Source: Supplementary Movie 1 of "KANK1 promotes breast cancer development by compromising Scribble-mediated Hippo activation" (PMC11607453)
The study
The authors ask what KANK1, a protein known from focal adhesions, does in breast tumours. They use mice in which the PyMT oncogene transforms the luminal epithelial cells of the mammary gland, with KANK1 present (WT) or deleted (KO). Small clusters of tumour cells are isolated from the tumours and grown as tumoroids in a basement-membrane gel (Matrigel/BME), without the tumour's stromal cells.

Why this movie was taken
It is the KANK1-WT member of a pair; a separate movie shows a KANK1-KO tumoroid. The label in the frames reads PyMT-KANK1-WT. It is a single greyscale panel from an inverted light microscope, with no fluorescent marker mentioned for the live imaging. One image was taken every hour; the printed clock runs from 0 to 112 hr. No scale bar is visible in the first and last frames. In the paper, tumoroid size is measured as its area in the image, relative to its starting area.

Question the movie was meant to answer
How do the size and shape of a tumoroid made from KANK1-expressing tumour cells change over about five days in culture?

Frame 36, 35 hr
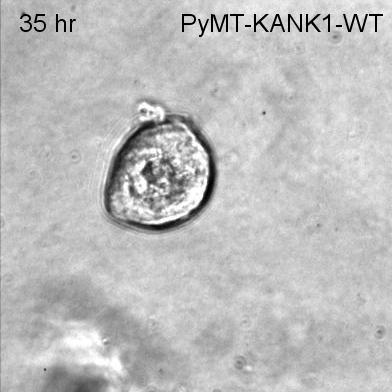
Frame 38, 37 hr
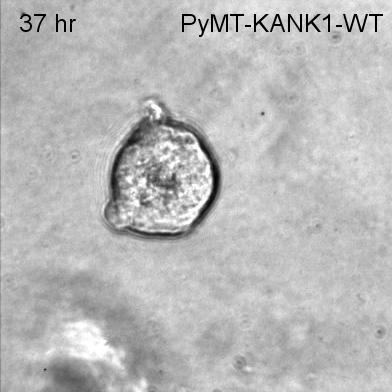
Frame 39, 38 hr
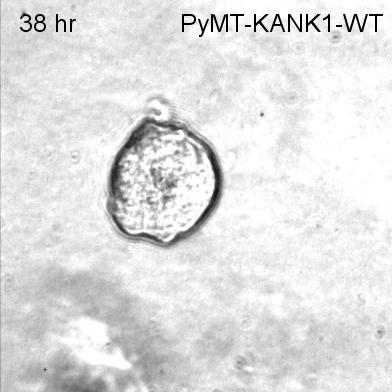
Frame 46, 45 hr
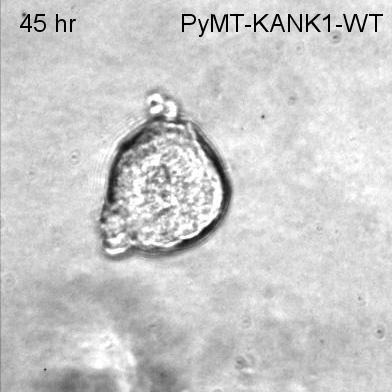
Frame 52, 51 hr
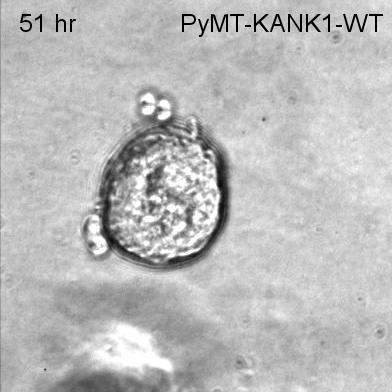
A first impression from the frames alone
One flank is a recurrent site of bulging and shedding for about 75 hours, while the opposite flank stays mostly smooth. Seen: almost the same gel-frame direction gives the blunt corner and bulge (35-37 hr), the blebbing knob and shed bodies (40-48 hr), the chain of refractile bodies (48-70 hr), the lobe and cap (75-86 hr), new beads (89-93 hr), and the cap that breaks down (106-112 hr). The opposite flank forms only brief corners and shows no comparable shed chain. The notes treat these as separate events, but together they look like a persistent hotspot. Inference: the cause could be a local gap in basement membrane, a softer gel, a clone with weaker junctions or matrix adhesion, or earlier debris disturbing the surface. If cells do exchange places, a gel-fixed hotspot would favour a matrix cause over a clone. It also argues against free whole-cluster rotation at these times. The single focal plane and the thick optical rim on the opposite flank could hide events there.

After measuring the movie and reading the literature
One tumoroid side bulges repeatedly, but not uniquely
In one mouse breast-tumour cell cluster the lower-left side accounted for only 7 of 23 measured bulges, fewer than the 10 at the top, so it is one of several active places and part of its apparent persistence is old debris that stayed put.

A KANK1-expressing mouse mammary tumoroid was filmed hourly for 112 h. The first reader saw one flank bulging and shedding for about 75 h while the other stayed smooth, and suggested a fixed weak place.

The tests a single hotspot needs came out against it or undecided. Of 23 automatically detected bulges, 7 lie on the lower left but 10 at the top; of the 7 large ones, 3 are lower left. One-direction clustering is not significant (p = 0.35), nor is the best-window scan (p = 0.076); a block-rotation test is borderline (p = 0.054). A three-site pattern has nominal p = 0.003, overstated because some detections repeat one bulge or body. Tests of cause, using membrane, matrix, death or cell labels, could not be run.

What is seen is narrower. A corner forms on the lower left by frame 36, becomes a blebbing knob at frames 40-47 and leaves refractile bodies. A second lobe rises at frames 76-85, 20-25 degrees away, just outside the old debris. This flank exceeds the opposite one at every setting, 51 against 20 of 78 frames at the middle one; the top scores 47. The 48-70 hr chain is mostly old debris: two of its bodies stay within about 3 pixels over ten hours before the mass overgrows them. In frames 62-75 the largest bulge is usually elsewhere, and late on it is upper left. The opposite side has corners and possible hidden bodies.

Hour-to-hour rotation is near zero after about frame 47, and injected turns were recovered; longer lags are weak. Lack of turning does not favour matrix over clone, since a gel-fixed place may then be cell-fixed too.

The matched KO tumoroid also bulges unevenly, on another side and with a moving angle. With one tumoroid per genotype this says nothing about KANK1. The usable MCF7 movies show no equivalent.

The paper prints this tumoroid in Fig. 3d, including the 80 hr lobe, and MCF7 ones in Supplementary Fig. 13b, but plots only size. Local basement-membrane breaches as exits are known, nearest in PMC8070162.

My reading: a few ordinary bulging events in a mass that hardly turns, made to look continuous by lingering debris. A few favoured or debris-primed places remain possible. The deciding test is the angle of each new event, debris counted once, in the authors' 20 WT and 15 KO recordings.

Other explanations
(1) A weakened place: basement-membrane gap, soft gel, or debris disturbing the surface (about 15%). FOR: two main episodes near one angle, the second just outside the debris. AGAINST: the top has more events, and the flank is mostly quiet in frames 62-75. Needs laminin/nidogen labelling and gel beads; not available. Fig. 3c shows an uneven nidogen rim in a KO tumoroid and a thin one in a WT, both other, fixed tumoroids.
(2) A clone with weak junctions or adhesion staying there (about 5%). The lack of hourly rotation means a gel-fixed place may also be cell-fixed, so it does not favour matrix over clone. Needs cell tracking; not available.
(3) Optical hiding on the right as the main cause of the asymmetry (about 10%). FOR: one focal plane and possible hidden bodies at frames 83-86. AGAINST: dark-rim width is similar all round (frame 61: 12.9 px at 220 deg, 12.2 at 40; frame 81: 14.3 and 11.3), and outline bulges there would still show.
(4) Drift or repeated frames: unlikely. No duplicates (minimum frame difference 5.5 grey levels); a tracked mark drifts only from y 112 to 135 over frames 29-109.

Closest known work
Nearest opened: PMC8070162 (by keyword). MCF10A acini show movement inside an intact membrane, then local membrane disruption, then cells leaving there. Same: a local breach as an exit place. Differs: benign acini on elastomer, labelled membrane, live invading cells; no angular recurrence over days in the passages read.
PMC9498339 (opened): basement-membrane holes around breast cancer spheroids grow over 24 h and let cells through. Differs: many holes, collagen gel, invasion rather than debris.
PMC9465044 (opened): apoptotic single cells or pairs leave immature MCF10A spheroids under cyclic strain. Differs: strain-driven; no repeated site in the passages read.
PMC4608012, PMC10605924, PMC9523704, PMC8860846: titles and openings only.
What is left as new: only an hourly angular record of bulges and lingering debris in one tumoroid. Seven abstract searches found no such map; that is a limited search.

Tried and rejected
First automatic mask failed after about frame 95; replaced by a polar edge trace checked on overlays, which misses some detached bodies and the cap at frame 86 and sometimes includes debris. Background phase correlation was unreliable (error 0.8-0.9) and unused. One dot track jumped between marks (dot2) and was discarded. The brightness kymograph is contaminated by the out-of-focus neighbour below. A single-direction hotspot failed the direction test, the window scan and the block test at 0.05. Neighbour-driven bulging: its image lies below rather than lower left and at another depth; not supported, not excluded.

